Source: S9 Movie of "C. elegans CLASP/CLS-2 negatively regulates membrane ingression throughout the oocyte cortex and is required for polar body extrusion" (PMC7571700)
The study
The authors film live C. elegans oocytes during meiosis I to ask how the structure of the meiotic spindle relates to polar body extrusion, the very unequal division that discards chromosomes. They compare control oocytes with oocytes lacking one of three proteins needed for normal spindle assembly: CLS-2 (CLASP), KLP-18 (kinesin-12) or MEI-1 (katanin, which severs microtubules).

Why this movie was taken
It is one of two example movies of an oocyte after mei-1 knockdown by feeding RNAi. The oocyte was dissected out of the worm (ex utero) and imaged by spinning disk confocal. mCherry::PH marks the plasma membrane (shown in black) and GFP::H2B marks the chromosomes (magenta). Single panel; each frame projects the five focal planes containing most of the chromosomes (1 µm apart; sum for membrane, maximum for histone). Images were taken every 10 s; 41 frames, played at 5 frames per second. No clock or scale bar is visible in the frames seen.

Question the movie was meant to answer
Without MEI-1, how do the plasma membrane and the chromosomes behave during meiosis I, near the chromosomes and around the rest of the oocyte?

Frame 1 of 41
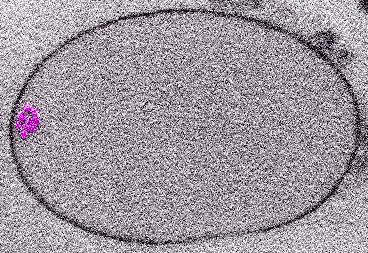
This C. elegans oocyte is in meiosis I and has not visibly begun to divide: its chromosomes sit in one cluster just beneath the cortex at one end, and mCherry::PH traces a smooth plasma membrane with no clear furrows or bulges.

Normally, the oocyte builds a bipolar spindle without centrosomes, brings it to the cortex and turns it end-on at anaphase. From other work, the actomyosin cortex then contracts across the whole oocyte, producing transient furrows, while a contractile ring forms over the spindle and ingresses around it. The membrane pushes out and pinches off one chromosome set in a tiny polar body, leaving nearly all the cytoplasm for the embryo. MEI-1, the severing subunit of katanin, cuts microtubules into short pieces that help build the bipolar spindle, and it also helps move the spindle to the cortex. Knocking it down tests whether the cortex can still shape a polar body around a badly organised spindle.

Here GFP::H2B shows clumps of chromatin around a paler centre, rather than a tidy metaphase plate or two separating sets. That fits the apolar spindle expected without MEI-1, although microtubules are unlabelled and a normal plate seen face-on could also look ring-like. The cluster is close to the membrane, so cortical signals from the spindle or chromatin could probably still reach it.

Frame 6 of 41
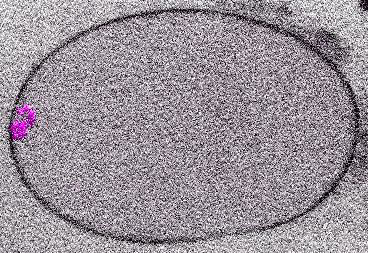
The chromosome cluster is drawn the last short distance to the cortex as a unit. Over these 50 s it shifts steadily outward and tilts, so one end now abuts the plasma membrane while the other stays in the cytoplasm. The oocyte outline barely moves, so this is motion within the cell rather than drift of the whole oocyte.

In other work, oocytes lacking MEI-1 fail the early, kinesin-1-dependent move to the cortex but can still make a later, dynein-dependent move around anaphase onset. This approach is probably that late step, though cytoplasmic streaming could also contribute and neither motor is visible here.

GFP::H2B has gathered into a denser lobe at the membrane, with looser chromatin behind it. That could be rotation or rearrangement of the cluster; two separating sets are not evident. The membrane shows no clear furrows, even beside the chromosomes, so contact alone has not yet triggered visible cortical ingression.

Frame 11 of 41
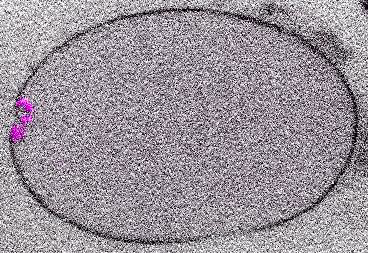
The chromosome cluster is loosening and spreading along the cortex. Over these 50 s the hook of GFP::H2B stretches, its connecting strand thins, and by the end it has nearly resolved into a dense mass at the membrane, a small middle clump and an upper mass that has itself come close to the membrane. The change is gradual, with the gaps clearest in the last 10–20 s.

This may be the start of anaphase, when separase cuts the cohesin holding homologs together. However, there are three unequal lumps, not two facing plates. They also lie roughly parallel to the membrane, whereas a normal anaphase spindle, turned end-on, would send one set outward and one inward. Without organised poles, forces on the chromosomes probably lack a shared axis. Simple loosening or turning of the cluster remains possible.

A very faint, separate GFP::H2B speck also lies in the cytoplasm and seems to drift nearer, from about a sixth to an eighth of an oocyte length from the chromosomes. It was not visibly shed by the cluster. It might be sperm chromatin: after mei-1 knockdown, stronger cytoplasmic streaming can carry sperm contents toward the spindle (PMC11288632). No sperm marker is present, so a lost chromosome is not excluded.

The membrane next to the chromosomes is at most slightly flattened, and no clear furrow has formed, so strong cortical contraction is not yet evident.

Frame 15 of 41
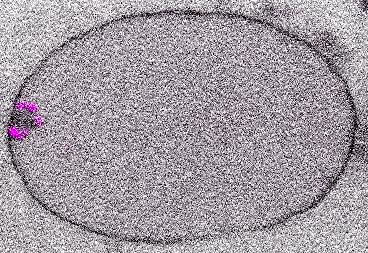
The plasma membrane has begun to respond where it meets the chromosomes. In the last 20 s of this interval, mCherry::PH signal builds up in the space between the chromatin masses, where it had been little above the cytoplasm. Over the same seconds the middle GFP::H2B clump moves inward, turning the row of masses into an arch open toward the cortex. The outer masses stay beside the membrane and no longer spread apart, so the earlier spreading has given way to inward bowing.

The simplest reading is that membrane is folding inward inside the arch, probably as contractile-ring ingression begins around the disorganised spindle. The diffuse patch could be sloping membrane summed across focal planes, or PIP2-rich membrane gathered there. The fold might push the middle clump inward, but spindle forces or turning of the cluster could also move it.

The faint speck comes nearer, to about a tenth of an oocyte length from the chromosomes, as expected of something drifting in from the cytoplasm rather than escaping from the spindle.

Elsewhere, the oocyte outline flattens slightly, with shallow dents on opposite sides in the last 10–20 s, suggesting that cortex-wide contractility is starting too. No polar body is evident.

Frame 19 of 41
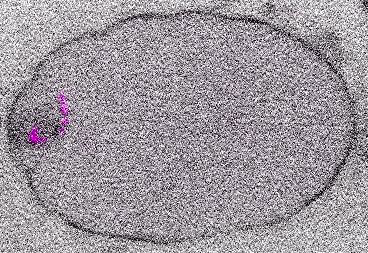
The chromosomes are being carried away from the cortex as the oocyte's contractions strengthen. They barely move for the first 10 s, then GFP::H2B shifts inward over the next 30 s. The oocyte's end stays almost in place, so the chromosomes themselves are moving.

Two chromatin groups can now be followed. The mass that lay at the membrane becomes a compact hook, while the upper mass and middle clump join into a curved file. Their ends come close after 20 s, almost making a ring, but do not fuse; over the last 20 s the gap widens as the file straightens and moves farther inward than the hook. The groups occupy broadly similar projected areas, so this could be a rough segregation into two comparable sets, although homologs cannot be identified.

Diffuse mCherry::PH signal now spans the gap to the cortex and surrounds the hook. This extends the earlier infolding idea: membrane ingressing deeply, perhaps out of plane, may be pushing chromosomes inward. Membranes associated with the spindle, moving with it, are an alternative.

Nearby, the cortex flanking the chromosomes indents. A sharper furrow farther along the opposite side deepens and then partly relaxes, consistent with transient cortex-wide contractility; which indentation belongs to the ring is unclear. No polar body has pinched off.

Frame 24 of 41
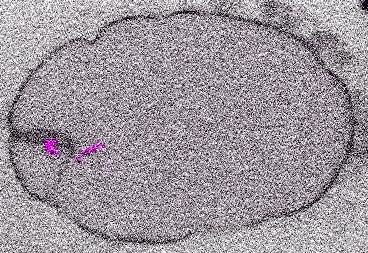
The plasma membrane is now folding deep into the oocyte, and the ingression lies between the two chromatin masses. The diffuse mCherry::PH signal sharpens over these 50 s into a band continuous with the cortex. It passes the compact mass and ends near the inner file, which favours true infolding over spindle-associated membranes. In the last 10 s a fainter line extends from the tip toward the flanking cortex. If it is membrane, the furrow may be beginning to wall off an unusually large pocket beside the compact mass; closure is not visible.

Both masses move further inward, while the file swings to point into the cytoplasm, fastest in the first 30 s. Their separation hardly changes, so they travel together, as membrane pushing or cytoplasmic flow would predict, with no sign of active spindle-driven separation in this interval.

The faint speck now keeps a nearly constant distance from the file as the file moves inward. It may have become linked to the spindle, as captured sperm chromatin does in other mei-1 knockdown oocytes (PMC11288632), or both may ride the same flow.

Away from the chromosomes, shallow furrows deepen, relax and reappear, now also at the opposite end. Cortex-wide contractility therefore clearly persists after MEI-1 knockdown.

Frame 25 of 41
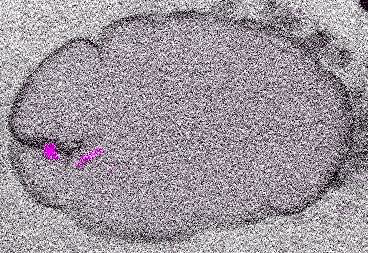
Cortical contraction appears to strengthen, and the end of the oocyte holding the chromosomes is pinched into a lobe. The cortical notch on the side flank becomes a deep, hooked furrow. Between it and the ingression by the chromosomes, the plasma membrane bulges out, probably because cytoplasm is displaced into a region the cortex restrains less. The oocyte probably also shifted in depth: much of the membrane blurs while both GFP::H2B masses brighten by roughly a third in the same 10 s. Some of the abrupt change may therefore be a different slice through the same furrows.

The mCherry::PH band now runs in a smooth curve from the lobe's cortex to the compact chromatin, strengthening the case for true infolding. Band, compact mass and file all shift sideways, away from the lobe, and the gap between the GFP::H2B masses hardly changes. That fits membrane or cytoplasm moving them together better than active segregation.

The faint line that suggested a closing pocket beside the compact mass is no longer clear, but with the change in depth its absence says little either way.

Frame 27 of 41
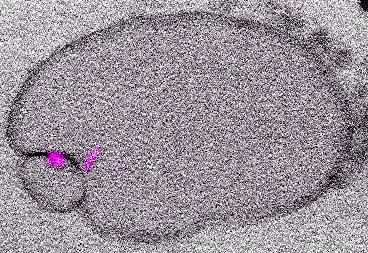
The oocyte is now walling off a large cytoplasmic pocket beside the compact chromatin mass, while the file of chromatin stays on the oocyte side. Over the first 10 s the flank opposite the ingression steps inward. In the next 10 s this becomes a furrow reaching up toward the ingression's tip, which bends past the compact mass to meet it. The mCherry::PH line almost encircles the pocket, nearly a fifth of the oocyte's length across, though it is faint beside the file, so closure is uncertain. The compact mass is pressed against the pocket side of the wall. The two furrows may be opposite sides of one contractile ring, set very wide and off-centre by a disorganised spindle.

This continues the pocket suggested earlier by the faint line. The lobe on the other side was only a transient bulge: its hooked furrow relaxes and is gone by the end, as expected of cortex-wide contractility rather than a ring.

The file pivots to lie along the pocket's wall without moving much farther away, so membrane ingression, more than spindle elongation, seems to be partitioning the chromosomes. Whether the pocket will pinch off is still open.

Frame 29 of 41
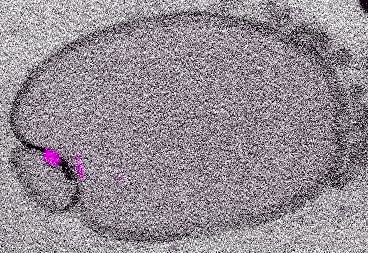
The oocyte's plasma membrane now outlines almost the whole pocket, which looks like a greatly oversized polar body. In the first 10 s the mCherry::PH gap beside the file fills in, giving an almost continuous wall from the ingression to the opposite furrow. Over the next 10 s that wall straightens and the pocket tilts and narrows against the rounding oocyte, probably as cortical tension relaxes. This supports two sides of one wide constriction meeting. The outline covers only a few focal planes, however, so an opening above or below could remain, and neither sealing nor abscission is shown.

The compact GFP::H2B mass, pressed against the pocket side of the wall at first, comes to lie in line with it; it could end up on either side or be trapped in the closing ring. The file keeps pivoting until it lies along the wall on the oocyte side, and dims, perhaps by leaving focus. The separate speck shows clearly deeper in the oocyte. It stays nearly still while the file swings away from it, so any link between them is loose. The membrane is thus dividing cytoplasm without cleanly sorting chromosomes.

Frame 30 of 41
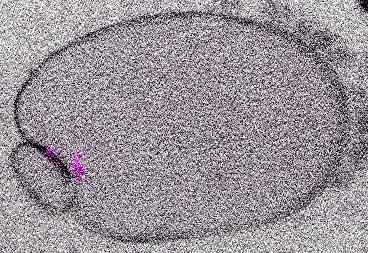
The oversized pocket persists as a rounded compartment against the oocyte, so the partition holds for another 10 s without visibly pinching off. Its near end now meets the oocyte at a sharper notch, and mCherry::PH traces a straighter wall, consistent with a still-tensed constriction or with both surfaces rounding up. Beyond the file, however, the wall is fainter than before, so there may be an opening there, or membrane that has tilted out of the imaged planes.

The compact GFP::H2B mass abruptly shrinks to a weak spot in the wall, the file becomes brighter, broader and kinked on the oocyte side, and the deeper speck vanishes. Chromatin can't be lost that fast, and the two masses stay apart with no visible transfer between them. All three changes in the same 10 s most likely mean that the imaged depth shifted, or the oocyte rolled, relative to the chromosomes. The file's new shape is thus partly a new view of it, and the wall's weaker far end may be too. Which side will keep the compact mass remains unresolved.

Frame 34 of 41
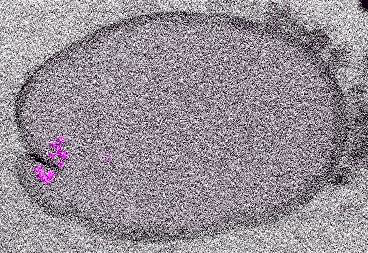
The oocyte's attempt at an oversized polar body is failing: the partition reopens, and the pocket merges back into the main cytoplasm. The furrow opposite the ingression goes first, leaving only a shallow notch after 10 s that smooths out over the next 30 s. The mCherry::PH ingression retreats more gradually to a short stub near the cortex. Such rapid reopening means the pocket was probably never sealed. The contractile ring probably lost tension or its anchorage before closing, perhaps because the disorganised spindle gave it no stable central midzone to constrict around. Rings in several other oocytes with altered microtubules also distort, collapse into one furrow and regress (PMC10569601).

The file of chromatin moves back toward the cortex with the retreating membrane and loosens into several clumps across the stub's tip. The compact GFP::H2B mass stays faint against the wall for 30 s and returns brightly only in the last 10 s, as the membrane blurs, which supports focus as the cause of its fading. It now lies off the wall, in what had been the pocket's cytoplasm. The deeper speck also returns, so it is a persistent object, perhaps sperm chromatin or a lost chromosome. All of it now appears to share the oocyte's cytoplasm, with nothing yet discarded.

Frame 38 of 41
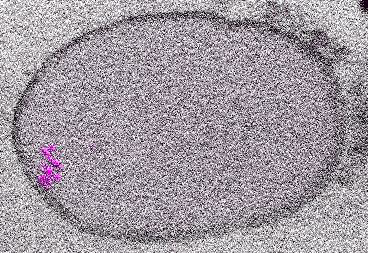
The oocyte completes its retreat from polar body extrusion: the ingression is resorbed, and the chromosomes on its two sides regroup at the cortex. At 10 s the fading mCherry::PH stub still separates the two masses and forms one side of a small, blunt lobe around the compact mass. By 20 s stub and lobe are gone, leaving a smooth membrane there with no pinched-off pocket. The contractile ring has probably disassembled or lost its grip, and the oocyte rounds up as the large cortical furrows subside.

As the stub disappears, the compact mass and the loosened file draw together, and by the end the GFP::H2B clumps form one ragged column beside the membrane. Much of the gap had already closed while membrane still lay between them, so the wall alone did not set their spacing. Relaxing cytoplasm or residual spindle microtubules could have brought them together, although overlap from rotation may contribute, especially in the last 10 s.

The separate speck stays apart and fades, perhaps by leaving focus. The visible chromatin thus remains in the oocyte, so if no later attempt succeeds, the egg would keep surplus maternal chromosomes.

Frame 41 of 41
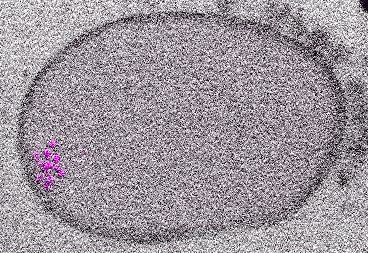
The oocyte ends this recording with its contractions quiet and its visible chromosomes still inside, now loosening from one another. Over 30 s the ragged column of GFP::H2B gradually opens into a scattered group of roughly eight to ten small clumps beside the cortex, and the formerly compact mass is no longer distinct. The clumps may be individual chromosomes coming apart as the oocyte leaves anaphase I and prepares for meiosis II. If all six homolog pairs had separated and been retained, twelve bodies would be expected, but overlap prevents a reliable count, and relaxation or turning of the cluster could also spread them.

The last shallow dent smooths out and no new furrow forms, so cortical contractility has subsided. The stray speck remains faintly visible, so it persists rather than disappearing. In this oocyte, then, MEI-1 knockdown left cortex-wide furrowing and deep ingression possible, but the membrane failed to complete a stable polar body by the end of filming.

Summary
During meiosis I the oocyte must shape a small contractile ring around its spindle while its whole cortex contracts, so that one chromosome set leaves in a tiny polar body. After mei-1 knockdown, the chromosomes started as one cluster near the cortex (0 s), moved against it (by 50 s) and spread into three lumps along it (by 100 s). The mCherry::PH membrane began gathering between them at about 130–140 s. By 180 s the chromatin formed a compact hook and a deeper file, while furrows formed and relaxed elsewhere (180–240 s). The ingression deepened between them, and at 260–290 s an opposing furrow outlined a large pocket, nearly a fifth of the oocyte's length. The compact mass lay against or in the wall and the file stayed on the oocyte side. By 330 s the partition had reopened; by 350 s its last stub was gone, and by 370 s the chromosomes had regrouped. At 400 s they lay as scattered clumps inside a smooth oocyte. Probably the disorganised spindle could trigger ingression but not position or stabilise it.

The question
Near the chromosomes, the membrane ingresses deeply, briefly outlines an oversized polar body, then regresses; no chromosomes are visibly discarded (frames 15, 25, 29, 34, 41). The chromosomes form two groups of broadly similar projected area that move inward together and later regroup, without recognisable bipolar segregation. Around the rest of the oocyte, furrows still form and relax, most strongly around frame 25, and subside by frame 41. In the companion mei-1 movie (S10), a large pocket encloses all the visible chromosomes, then shrinks back, so transient oversized pockets recur although their contents differ. In one control (S3), two compact sets lie end-on to the cortex, the outer set is also carried inward during ingression, and deep transient furrows form too; inward carriage and global furrowing are therefore not specific to MEI-1 loss. The movie shows these behaviours clearly within the imaged planes, but depth shifts around frames 25, 30 and 34 limit what can be said about closure. Microtubules and the ring are unlabelled, and filming stops at 400 s.

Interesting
1. The hook and file draw apart mainly at 150–180 s, as membrane gathers between them, then keep a nearly constant separation while the fold deepens, and begin to close up from about 260 s, before the wall is gone. Membrane may start the separation, but it does not simply set it; residual microtubules or flow could contribute. I am moderately confident. Test by imaging tubulin with membrane and chromatin, and by blocking furrowing with reduced RhoA or myosin activity.

2. The pocket's two walls come from an ingression beside the chromatin and a later furrow on the opposite flank. They may be one very wide ring or a fortuitous meeting with a global furrow. I am unsure. Full-depth imaging of labelled anillin or myosin would show whether they are connected, and whether the pocket ever closed.

3. A faint GFP::H2B speck, hinted at from about 40–60 s and firmer from 100 s, approaches from the cytoplasm and then keeps station with the file (about 180–260 s). It could be sperm chromatin: in other mei-1 knockdown oocytes, sperm came within 5.5 µm of the spindle in 12 of 51 movies and stopped moving relative to it each time (PMC11288632). A chromosome missed by the spindle remains possible, and the earliest positions are near the noise. A label for paternal mitochondria with deeper stacks would decide.

